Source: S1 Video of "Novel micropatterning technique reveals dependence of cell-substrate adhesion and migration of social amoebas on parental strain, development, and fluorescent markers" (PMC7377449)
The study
The authors make glass coverslips coated or micropatterned with polyethylene glycol (PEG) gel and test how cells of the social amoeba Dictyostelium discoideum adhere and migrate on them. They compare two axenic laboratory strains (AX2 and AX4), vegetative and developed cells, and cells with and without fluorescent protein markers.

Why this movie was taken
It is one of the tests on a uniform, unpatterned PEG-gel layer (about 4 µm thick, on glass). The cells are wild-type AX2 without fluorescent markers, developed by shaking for 5 h with a 50 nM cAMP pulse every 6 min. Plated cells were given 10 min to settle. The dark tapered object entering from the left is a micropipette leaking the chemoattractant cAMP. Single greyscale transmitted-light view; no colour or marker. The printed clock runs from 00:00:00 to about 00:11:26 over 138 frames, so about 5 s per frame. The scale bar at lower left is unlabelled; the related still figure gives 50 µm, probably the same here.

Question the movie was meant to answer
How do developed AX2 cells on a PEG-gel surface behave in a cAMP gradient, and can they get enough traction there to migrate?

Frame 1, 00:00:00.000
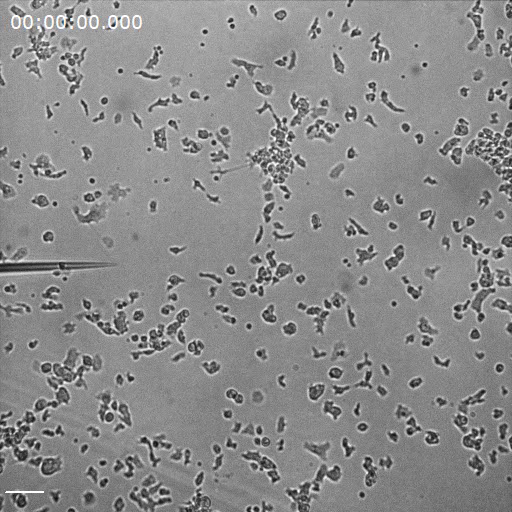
These are starved Dictyostelium amoebae that five hours of cAMP pulses have pushed from solitary feeding toward aggregation. In work on other surfaces, such cells express the cAMP receptor cAR1 and cell–cell adhesion proteins. A gradient across cAR1 acts through G proteins, Ras and PI3K to favour actin polymerisation at the up-gradient side, while myosin II contracts the rear and sides. Moving the body also requires grip. Dictyostelium lacks integrins, and its adhesion to glass falls about tenfold over the first six hours of development, by which stage the remaining hold no longer depends on the membrane proteins SibA and SadA [PMC4172474] and is probably largely nonspecific. Long PEG chains are a standard way to abolish adhesion [PMC9197732]. The leaking micropipette therefore tests two things at once: whether the cells read the gradient, and whether they can pull themselves along the gel.

At the start, the population is mixed. Many cells are elongated or carry protrusions, consistent with developed polarity, while others are rounded, which could mean weak attachment, less development or simply a passing shape. Cells also touch in short chains and clumps, including a compact mound well away from the pipette, probably reflecting developmental adhesion and perhaps clumping carried over from shaking. Long axes point in many directions and no cells crowd the tip, so no collective response to the pipette is evident yet. One still frame cannot show whether any cell is crawling.

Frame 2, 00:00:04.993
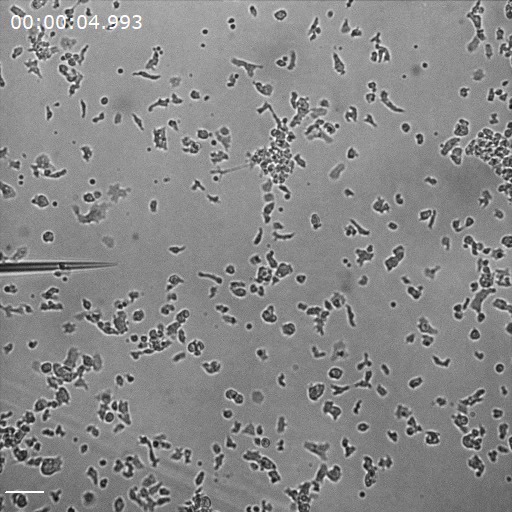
Over these five seconds the amoebae mostly hold their places. A few cells between the pipette and the compact mound change outline slightly, including an elongated one that now looks more bent. This fits a living actin cortex that is still extending and retracting its edge, although cells rocking on a weak attachment could look similar.

The lack of travel does not yet mean they lack traction. Developed cells on ordinary surfaces crawl at roughly 10 µm per minute, so even a well-gripped cell would advance only about 1 µm here. In other work, cAR1 signalling and the first actin response to cAMP begin within seconds, but turning that into net movement takes longer. No shared turn toward the tip is visible.

The cells are also not being swept along together, so any flow from the pipette is too weak to carry them, though resting on the gel without drifting is not proof of firm adhesion.

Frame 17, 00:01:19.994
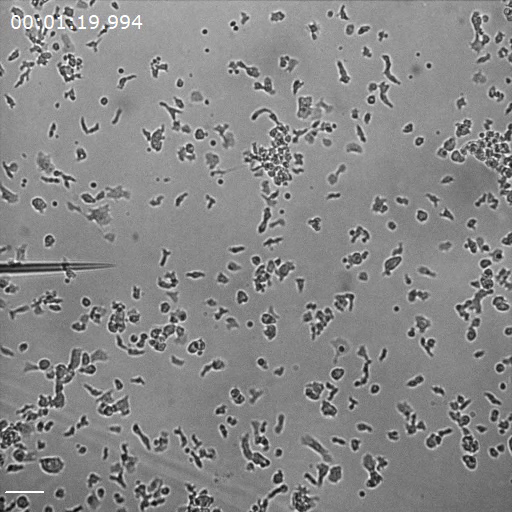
Some amoebae are now crawling on the gel, so they can turn actin protrusion and rear contraction into net travel. Two elongated cells beyond the pipette tip each advance steadily toward it, covering roughly 18–20 µm in 75 seconds (about 15 µm per minute if the bar is 50 µm). Nearby rounded cells and clumps move far less, which argues against fluid drift and suggests that grip or polarity differs between cells.

One of the two extends forked protrusions on its way. In other work, pseudopods often split and the better-placed branch is kept, which is probably one way cAMP sensing steers a cell.

A shared bias is already present under the varied paths. About 70% of the separate cells that travel appreciably end nearer the tip, and separate cells as a whole gain about 3 µm per minute on it. Cells above the pipette gain most, about 7 µm per minute, while those below show no clear bias yet. This fits early chemotaxis that is still weak or uneven.

The compact mound persists while the cells around its edge rearrange, and cell–cell contacts probably hold its members together.

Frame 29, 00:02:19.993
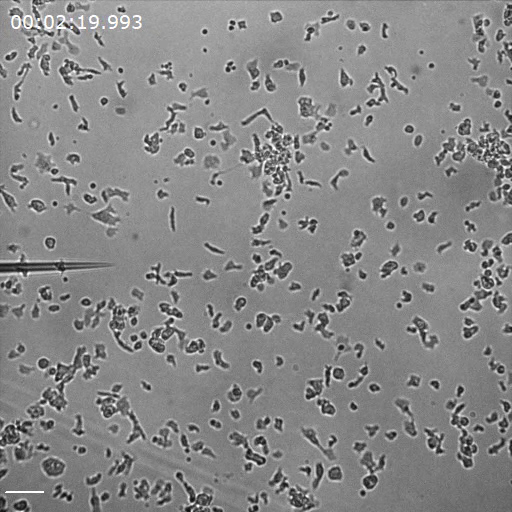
Cells just beyond the pipette are now gathering into a loose file, which suggests that migration toward cAMP is beginning to draw cells together. One elongated cell soon meets a small clump ahead of the tip, and the joined group then extends branched protrusions toward the pipette. Behind it, two cells crawl the same way, each covering roughly 15–18 µm in the minute if the bar is 50 µm. That sustained pace supports the earlier finding that the gel gives enough traction.

Developed cells are known to relay cAMP themselves, with the adenylyl cyclase that makes it carried to their rears (PMC5445419), so followers could be tracking both the pipette and the cells ahead; this movie cannot separate the two. Chance contact followed by adhesion could also build such a file.

Farther below the pipette, another elongated cell joins a clump, while several rounded cells nearby stay put and the compact mound persists. The visible gathering is confined to the tip, but the pull reaches farther: nearly four in five of the separate cells that travel appreciably end nearer the tip, including many well away from it. Grip, polarity or cell–cell adhesion probably limits those that stay.

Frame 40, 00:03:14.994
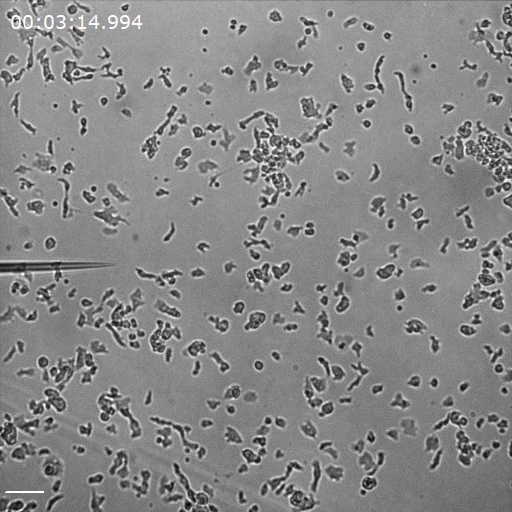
The amoebae are increasingly joining end to end, the arrangement that precedes streaming. Ahead of the tip, the joined group straightens, and its lead cell stretches into a long process that brings the front about 13 µm closer to the pipette. A follower and a separate elongated cell behind it each cover about 15 µm the same way in 55 seconds (if the bar is 50 µm), so the approach continues at an undiminished pace.

Well below the pipette, several separate cells link into one slender chain. Others form on the far side of the mound and beside a clump above the tip, but their axes do not all point toward the pipette. They probably reflect local cell-to-cell cAMP relay, end-to-end adhesion through proteins such as csA, or both, rather than the pipette's gradient alone.

A rounded cell close to the pipette shaft barely moves, so proximity to the source does not guarantee migration; weak grip or poor polarity could explain this.

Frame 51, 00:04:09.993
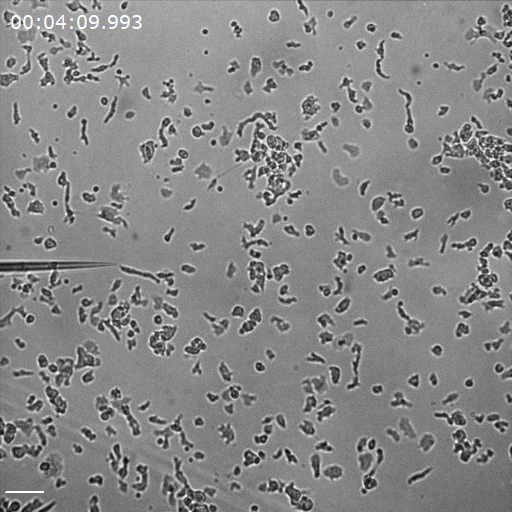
The cells ahead of the pipette have almost completed their approach. The lead cell, drawn out into a long process, brings its front to within a few micrometres of the tip, advancing about 20 µm in 55 seconds (if the bar is 50 µm). The cells behind it stay in line and the nearest follower gains about 12 µm, so the file is stretching while moving as a unit. Sustained front actin polymerisation with rear contraction, gripping the gel well enough, probably drives this. A separate elongated cell from beside the clump below the tip also crawls roughly 15 µm toward it, so the source is attracting cells from a second side without help from the file's lead.

Elsewhere cells travel just as well but on other courses. Above and beyond the mound, a slender pair or chain glides roughly across the pipette direction until it meets a rounded neighbour, and a distant clump extends an elongated cell. Local cAMP from neighbours or random persistence could explain both.

The slender chain below the pipette has partly separated, so these early links are reversible, while another forms farther away. The rounded cell by the shaft hardly moves.

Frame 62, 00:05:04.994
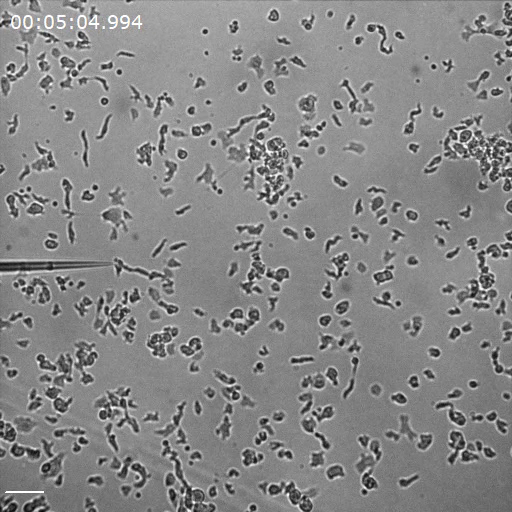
The first amoebae have reached the cAMP source, and they reach it from two sides. The file's leader touches the tip within about ten seconds and its front bends and lingers there. The separate cell coming up from below crawls on for roughly 19 µm (if the bar is 50 µm) and, about 45–50 seconds in, meets the leader at the tip, so the forked shape there is two cells in contact. Small knobs push out beyond them; right at the source little gradient remains ahead to choose one pseudopod, so competing protrusions probably persist.

Recruitment from behind strengthens the case for chemotaxis. A separate cell crawls about 20 µm to the file's rear, while two elongated cells just above the file each cover a similar distance broadly tipward. Approaching along different paths at this pace in 55 seconds, these cells favour active guidance with adequate grip over drift, although cAMP released by the file may be helping to guide them.

The response is still patchy: farther out, small groups below the mound merge into a tighter cluster of their own, and the rounded cell by the shaft creeps only about 2 µm.

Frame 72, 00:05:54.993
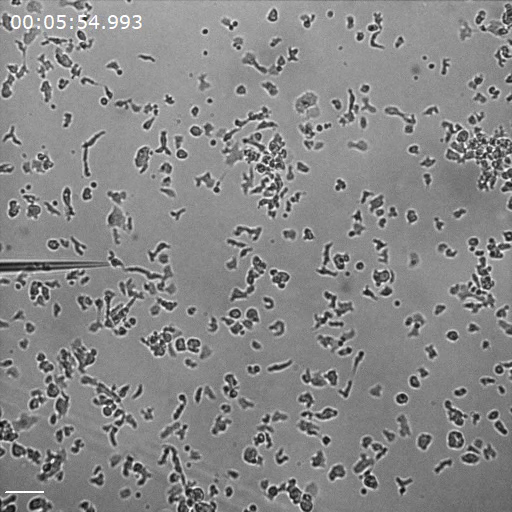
The lead amoeba and the cell that met it at the cAMP source now draw together into one compact body with a small knob of protrusion, and the leader's tie to its file is strained. It stays stretched back to its follower for most of the interval, then in the last ten seconds its rear shortens and the link thins to a fine thread, without clearly breaking. Myosin II-driven rear contraction probably pulls against cell–cell adhesion there. The follower stays extended and aimed at the tip.

Just below the tip, clumped cells elongate, one toward the source and another toward the file. This fits a spreading response, with cAMP from the file a possible second cue.

Other approaches are diverted by neighbours. The two cells above the file barely advance and instead meet and bend together. Farther above the pipette, two slender cells crawl roughly 12–20 µm (if the bar is 50 µm) broadly toward it and link end to end.

Well below, a group lines up on an axis that misses the tip, so guidance there looks local and mixed.

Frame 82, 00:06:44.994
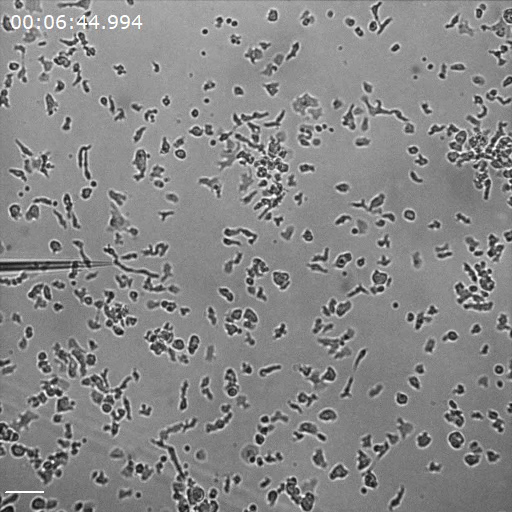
The cAMP source now both gathers and sheds cells. The file's follower crawls roughly 12 µm in 50 seconds (if the bar is 50 µm), and within about 25 seconds its front closes the thinned link to the cells at the tip. At the same time one cell comes out of that tip group, crawls about 14 µm away from the source in some 35 seconds, and ends free just above the file. The foremost body likewise extends past the tip. Where the gradient gives no clear direction, or receptors are saturated, cells probably wander off until it steers them again. At the file's rear, other cells elongate and line up beside it, so recruitment continues.

Below the tip, the clump withdraws the processes it had sent toward the source and becomes compact; mutual adhesion or neighbours' cAMP may outweigh the pipette for those cells. Above the pipette, the two linked slender cells fold side by side and barely advance, while another cell stretches to the shaft behind the tip.

Far below, a loose group joins a slender chain leading into a clump, resembling a short stream. The compact mound is fraying: cells at its near, lower end elongate and stick out of it.

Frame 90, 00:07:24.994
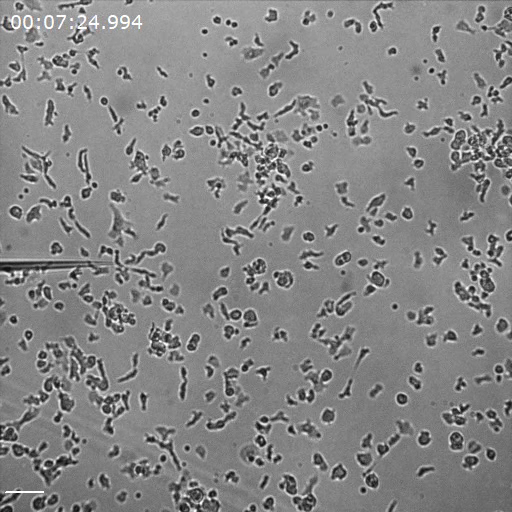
Cells are now converging on the cAMP source from several sides, which a cluster growing behind one leader would not by itself explain. The cell that had just left the tip links within about 15 seconds to the bent pair above the file, then turns its front back toward the source, so it leads a second chain home; this return is what renewed gradient sensing would produce, though contact with the pair may also have turned it. Just below, a small cell closes the last few micrometres and touches the cells there. Above the pipette shaft, two slender cells push their fronts roughly 13–18 µm tipward in 40 seconds (if the bar is 50 µm), so the grip needed for crawling persists.

The first file breaks again 10–20 seconds in, behind its first follower, which stays with the cells at and just past the tip. Far below, the short stream also fails: about 20 seconds in, a cell parts from its chain, and an elongated pair comes away from a nearby clump. Adhesion there probably yields to the cells' own traction.

The mound is dividing into two clumps, and cells strung out from its lower end reach toward the slender cells beneath it, so even packed cells can be recruited. The clumps below the tip stay compact, and the rounded cell by the shaft creeps about 3 µm.

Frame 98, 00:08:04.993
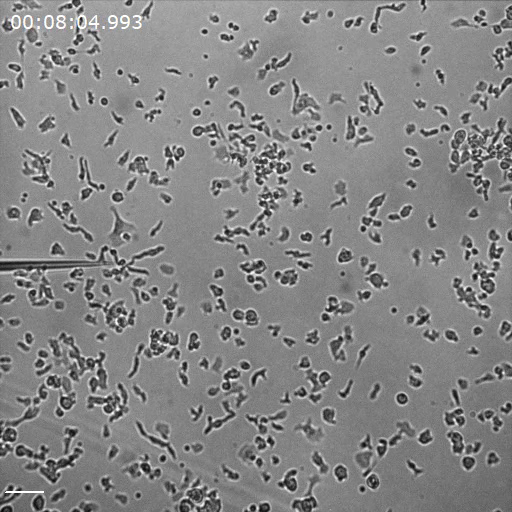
The cells at the cAMP source are now gathering into a small star-shaped cluster, fed by more than one file. The second chain straightens and pushes its front roughly 10 µm into the group at the tip (if the bar is 50 µm), while its rear scarcely moves. Much of this gain is therefore extension, probably driven by actin at the front cell with neighbours anchoring behind. The cells that had pushed past the tip now send an arm curling back until it reaches the pipette shaft, so having overshot the source they turn toward it again.

The approach above the shaft has stalled: the slender cells link together but their front hardly advances. Mutual contact may be competing with the pipette's signal. The cell by the shaft that had stayed rounded becomes angular and shifts only about 2 µm, so an active cortex alone is not enough; weak grip or unstable polarity remains possible.

Farther out, the mound has separated into two clumps, and cells leaving the lower one join the slender cells beneath it in a continuous chain. Migration, by traction on the gel, is therefore overcoming the contacts that held this mound together.

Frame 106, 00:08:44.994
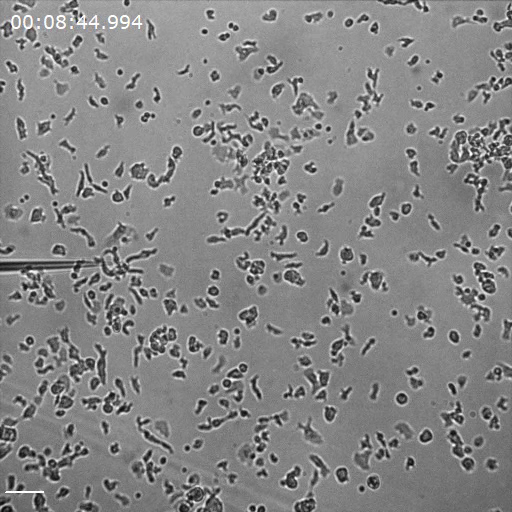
The gathering at the cAMP source is rearranging rather than simply packing tighter: its cells now form an open ring around the tip. The arm that had curled back to the shaft lies across it and, 20–30 seconds in, meets the cells on the other side, closing the loop around a clear centre. The pipette itself does not move, so the ring is the cells' own doing; cells that overshoot, turn back and hold their neighbours around a local source could build it.

The second chain's rear, which scarcely moved before, now comes in by about 10 µm in 40 seconds (if the bar is 50 µm) while its front stays at the cluster. Rear contraction, probably driven by myosin II, is completing the earlier extension, so the chain does crawl forward.

Farther above, two small groups elongate and link into a curved chain. Below the mound, the chain drawn from its lower clump straightens and pushes its leading end about 10 µm broadly tipward, consistent with attraction reaching this far or with local relay. The slender cells above the shaft gain only a few micrometres, and the cell by the shaft rounds up again, shifting only 2–3 µm.

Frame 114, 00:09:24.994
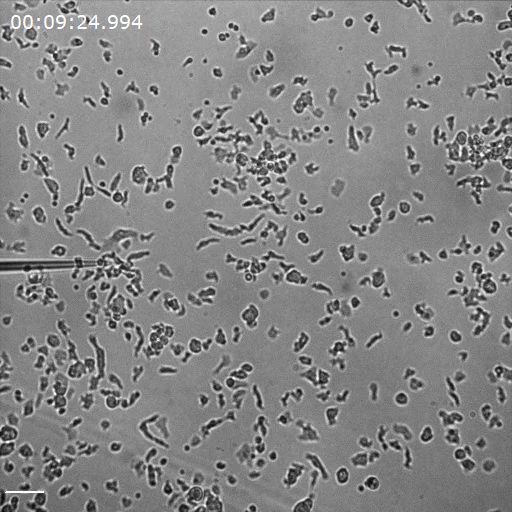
The aggregate at the cAMP source is tightening again: the open ring persists for most of the interval, then in the last 10–15 seconds its cells move inward and narrow the clear centre to small gaps. Cortical contraction and cell–cell adhesion probably pull them together around a source they keep probing. Just below it, elongated cells link into a short branch joined to the group, so recruitment continues.

Below the mound, the chain comes away from the clump it grew out of, and its lead cell in turn leaves it after about 20 seconds and crawls on alone, its front gaining roughly 14–17 µm broadly tipward (if the bar is 50 µm). It therefore does not need neighbours to pull or push it, although it may still sense their cAMP. Slender cells lie nearly parallel beside the remaining chain, as expected if they share a cue.

Above the shaft, the stalled approach resumes: one slender cell gains about 8 µm, and another leaves its clump and lines up behind. The rounded cell by the shaft creeps less than 2 µm.

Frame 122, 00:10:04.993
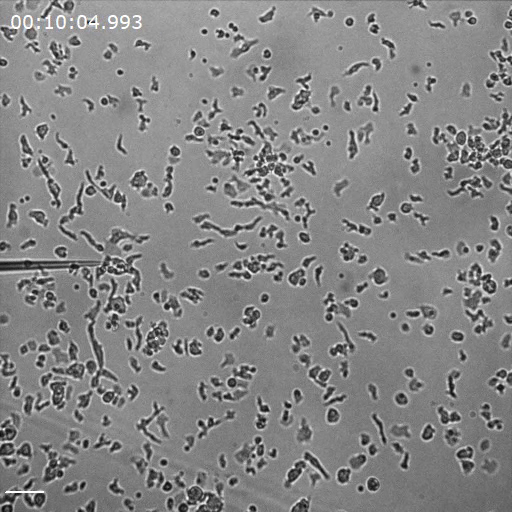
Local chains are now being drawn into larger files that lead to the cAMP source. Below the pipette, a long chain pushes its front roughly 20 µm upward (if the bar is 50 µm) and, about 25 seconds in, meets a spread cell beside the clumps under the tip; two cells form a fork at its rear. This points closer to the source than the earlier, misaligned group there, so attraction is probably overriding local axes, although cAMP relayed by the gathered cells may be the nearer cue.

Above the shaft, trailing cells gain about 15 µm and connect to the slender follower, whereas the foremost cell gains only about 5 µm. The file thus closes from behind, as expected when the path ahead is occupied.

Below the mound, a separate cell crawls about 17 µm tipward and joins its neighbouring chain, and another chain assembles alongside. At the tip the aggregate draws in an arm and stays compact, probably through cortical contraction and adhesion. The rounded cell by the shaft hardly moves, so the response remains uneven.

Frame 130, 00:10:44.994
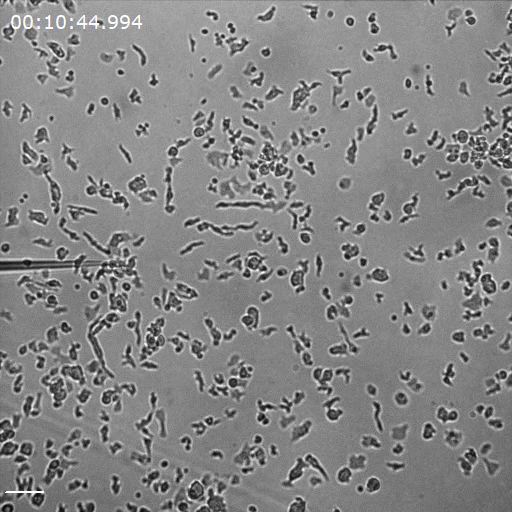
Cells are bridging the gap between local files and the cAMP source, using neighbours as links. Below the pipette, a small clump beside the gathered cells lengthens toward the long chain and, after about 20 seconds, joins its front. The chain bends into this link while its rear hardly moves, so the connection is made largely from the source side. Mutual attraction through relayed cAMP, stabilised by adhesion, could explain this; the pipette alone would not be expected to draw cells back outward.

Below the mound, one chain straightens and its leading end gains about 18 µm tipward in 40 seconds (if the bar is 50 µm), while a separate cell crawls about 13 µm the same way. Traction and attraction at this distance therefore persist. The compact clump near the long chain loosens and elongates, so its packing is reversible.

Above the shaft, trailing cells swing crosswise and part from the follower, so that file did not hold. The rounded cell by the shaft shifts only about 1 µm here, but small steps have carried it more than 20 µm since the start, broadly toward the tip, so it is slow rather than fixed.

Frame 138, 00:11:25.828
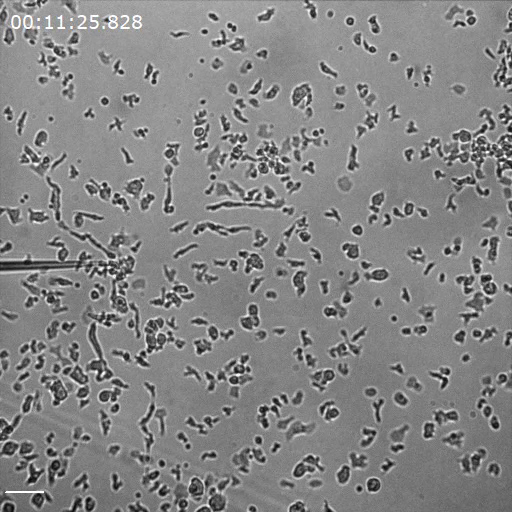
The files now lead right up to the cAMP source, giving a small branched aggregate fed by head-to-tail cells. Above the shaft, the slender leader gains about 6 µm in the first 15 seconds (if the bar is 50 µm) and only a few more after it comes up to the gathered cells. Its follower closes up behind it after about 20 seconds, and a different chain from farther above then links to the follower, making a nearly continuous file. The cells that swung crosswise remain apart, so the broken link is replaced by new recruits rather than repaired. Front protrusion probably supplies the advance, with adhesion and cAMP from the cells ahead guiding followers.

Below the mound, one chain's leading end gains about 12 µm tipward, and a separate cell ahead of its neighbour crawls about 17 µm. The chain below the pipette advances little: cells bunch at its rear, and its link toward the tip stays kinked and looks weaker by the end.

Developed AX2 cells therefore get enough traction on this gel to migrate up a cAMP gradient, individually and in files. The slow rounded cells by the shaft and the distant clumps that remain show that the response is uneven; this movie cannot separate poor grip from poor polarity or mutual adhesion.

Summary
Starved, cAMP-pulsed amoebae crawl by actin protrusion at the front and contraction at the rear, which works only with grip on the gel. In other work, cAR1 sets direction and cells relay cAMP and adhere head to tail, while adhesion to glass falls about tenfold in the first six hours of development [PMC4172474]. At 00:00 axes are mixed and no cells gather at the tip. By 01:20 two cells beyond it approach at roughly 15 µm per minute (if the bar is 50 µm), and separate cells across much of the field already gain on the tip, by about 3 µm per minute on average, a bias that lasts throughout. A file forms by 02:20–03:15. Its leader reaches the source by about 04:20 and a separate cell from below meets it there by 04:55. From 06:05 to 06:45 one cell leaves the tip, then turns back at the head of a second chain, and others arrive from several sides by 07:25. Cells that overshot curl back, close a ring around the tip by about 08:35, and narrow it to small gaps by 09:25. Meanwhile the mound frays from about 06:45, divides in two by 08:05, and feeds chains that extend tipward below it. By 11:26 files from above and below lead to a small branched aggregate. Some clumps and rounded cells respond little, and many links form and break.

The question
The movie answers most of the question clearly. Developed AX2 cells gain enough traction on PEG gel to migrate: separate cells crawl steadily (00:00–01:20, 09:25, 11:26) while rounded neighbours hardly move and small debris shows no drift toward the tip. They also accumulate at the cAMP source. About 70% of separate cells that travel appreciably end nearer it, moving down from above, inward from beyond and, more weakly, up from below. That convergence, with approaches from several sides (04:55, 07:25, 11:26), strongly supports chemotaxis. In the study's other movies, vegetative AX2 cells without a pipette crawl on the gel with no bias toward the same place, and developed AX4 cells stay rounded and shift together in one direction, as in drift. The answer is partial on mechanism: no moved-pipette control is shown, relay cannot be separated from the pipette's gradient, traction force is not measured, and this movie does not compare PEG with glass.

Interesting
1. A rounded cell beside the shaft creeps only about 27 µm in the whole movie, roughly 2 µm per minute, while others travel past at 15. It may be poorly developed, weakly attached or adapted to high cAMP. The slowness is clear, the cause unknown. A cAR1 or csA reporter with interference reflection imaging of contact area would separate development from grip.

2. Links between cells repeatedly break, re-form or are replaced (05:55–07:05, 10:45–11:26), and the mound comes apart as cells leave it (06:45–09:25). Weak substrate grip might shift the balance between cell–cell adhesion and traction, but young streams could be equally unstable on glass. I am confident of the breaking, not of a PEG effect. Comparing link lifetimes on glass and PEG, with csA mutants, would test it.

3. Cells at the source overshoot it, and one leaves and returns (06:05–07:25); others curl back to ring a pipette that does not move (08:05–08:45), and a clump near the source later extends outward to meet a chain (10:45). Receptor saturation at the tip could loosen steering, and the gathered cells may be becoming a relay source. This is tentative. A cAMP FRET sensor, pipette removal and adenylyl cyclase (acaA) mutants would test it.

